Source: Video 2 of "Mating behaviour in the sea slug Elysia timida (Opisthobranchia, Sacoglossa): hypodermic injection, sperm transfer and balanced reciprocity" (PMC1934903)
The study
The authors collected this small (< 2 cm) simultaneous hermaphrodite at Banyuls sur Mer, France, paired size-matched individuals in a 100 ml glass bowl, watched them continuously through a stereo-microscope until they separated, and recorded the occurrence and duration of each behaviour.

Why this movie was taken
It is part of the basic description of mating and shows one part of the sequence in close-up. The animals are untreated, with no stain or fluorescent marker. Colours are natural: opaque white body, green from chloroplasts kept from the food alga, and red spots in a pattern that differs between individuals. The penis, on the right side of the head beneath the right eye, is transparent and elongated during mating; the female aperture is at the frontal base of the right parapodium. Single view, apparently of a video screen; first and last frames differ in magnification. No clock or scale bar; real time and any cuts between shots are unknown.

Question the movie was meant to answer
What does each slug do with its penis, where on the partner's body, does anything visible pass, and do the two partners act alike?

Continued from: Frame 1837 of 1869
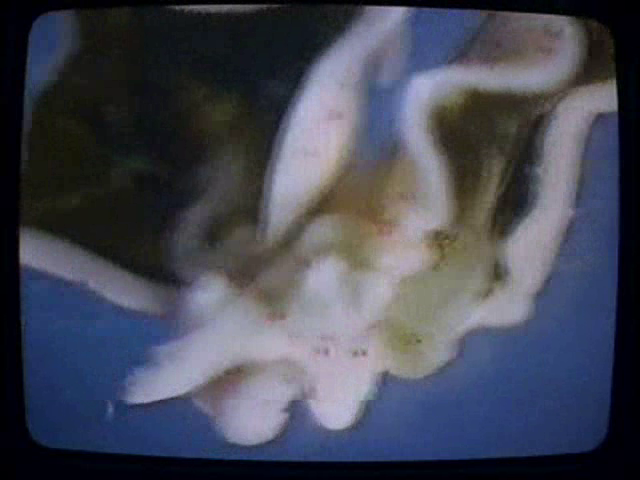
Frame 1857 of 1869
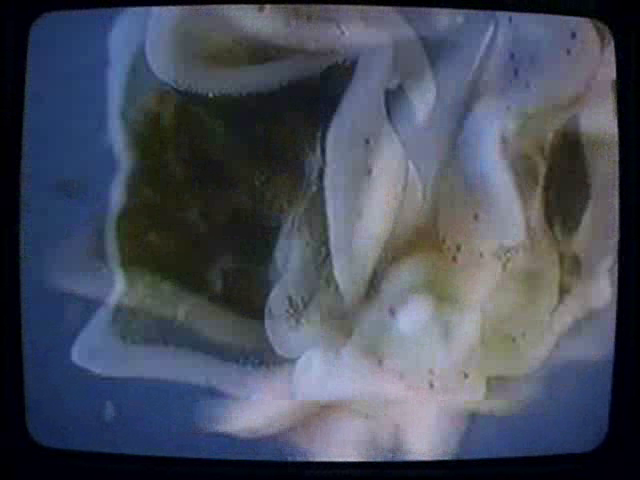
The slugs keep their interlocked mating pose until the image breaks up, with no visible stroke or withdrawal. Once focus returns, the crossed heads, blunt rhinophores and spotted folds hold their relations, and the upper slug's snout neither pushes forward nor pulls back from its partner's parapodial base. If a penis is engaged beneath the overlap, nothing on the surface betrays it.

The last frame blends two views, so the spotted fold's more upright look can't be taken as movement. The branched hump, fold base and snout recur in much the same arrangement, suggesting the same pair, though a cut and lost time are possible. More of one parapodium is now visible: it stands wide open, its pale margin framing the chloroplast-filled tissue and curling inward at one end. This suits parapodia held clear of the genital region, although light exposure could also favour spreading.

No shaft, insertion or ejaculate is visible, so reciprocal transfer remains unshown.

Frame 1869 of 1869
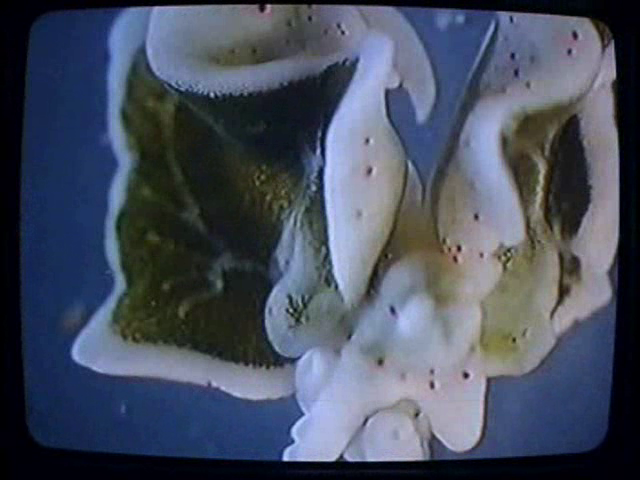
The mating pair is still joined at the front ends after the cut and shows no visible movement in the brief clear view that ends the movie. The cluster of red spots beside the looped tubules, the branched hump opposite and the upper slug's snout ahead of its spotted forehead all recur, so these are very probably the same two slugs. Because time may be missing, their similar posture suggests prolonged contact without measuring it.

One parapodium lies fully spread, and dorsal vessels branch across its chloroplast-filled tissue from near the hump, supporting my renopericardial reading. The rhinophores around the heads are short and blunt, and one has a scalloped edge, as expected if muscle shortening wrinkles its skin.

Both slugs probably had an everted penis before the close contact, suggesting mutual readiness. Here each head stays at the partner's front parapodial base, and the overlap hides any penis. Insertion site, ejaculate passage and reciprocal transfer therefore remain unshown.

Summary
Each *Elysia timida* is both male and female, and mating requires placing its right-sided penis near the partner's receiving tissue. Body-wall and parapodial muscles working on internal fluid probably do the positioning, with rhinophores sensing the partner. Times are frame numbers because real time is unknown and cuts occur at 569, 809, 1633 and about 1857.

In frames 1–565 the slugs held a nearly fixed head-to-flank posture; one neck then changed shape (from about 325) and the heads shifted apart (by 565), leaving a translucent strand near one partner's right parapodial base. In 569–805 both turned left in open water, each with a thin tapered process that was probably an everted penis. In 809–925 the heads touched and crossed. One slug opened a parapodium (about 1030–1060), then swung its head to its left (about 1100–1130), bringing its cleft snout against the front base of its partner's right parapodium. The crossed heads settled deeper by 1509, and by 1629 three of four rhinophores had shortened, so both animals responded. From 1633 to 1869 the interlocked pose persisted across cuts with no visible stroke, withdrawal or separation. The upper slug's forehead spots match in the opening and later shots, so the same animal very probably takes up the same posture twice, with circling shown between.

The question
The movie answers this partly. Both slugs probably everted a penis: early in the 569–805 turn a process showed beneath each right rhinophore, and one remains visible beside the left-hand slug at 805. Frame 565 gives the best evidence for a target, a translucent strand reaching the front base of the partner's right parapodium, near the female aperture, but its tip is unresolved. From 925 to 1869 the front ends overlap, hiding any penis; the mound visible between the necks is a snout.

Nothing recognisable as ejaculate passes, so standard insertion cannot be separated from injection through skin. The partners look alike in eversion, turning and posture; alike in sperm transfer is not shown.

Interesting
1. Rhinophores shorten in both slugs during the interlocked pose. The forward one falls to about half its length between 1381 and 1629, while creases gather on the lower slug's neck, and they stay blunt to 1869. Rhinophores also shorten in the study's separate film of a final transfer. This may reduce sensory sampling once the pair is positioned, or be a response to touch or genital contact. I am confident of the shortening, though tilting may add to it, and unsure of the cause. Timed filming from beneath could relate it to insertion, with gently touched single slugs as controls.

2. Both slugs turn left together (569–805), probably each seeking the other's right side, which could help keep access reciprocal. I am confident of the turning, but one pair cannot show coordination. Tracking many pairs against single slugs would test whether one partner's turns predict the other's.

3. Parapodia open between 925 and 1149 and mostly stay spread, exposing chloroplast-filled tissue. This may clear the genital region, or the filming light may drive it. The spreading is clear, its function a guess. Comparing mating and single slugs under infrared and under graded visible light would separate these.

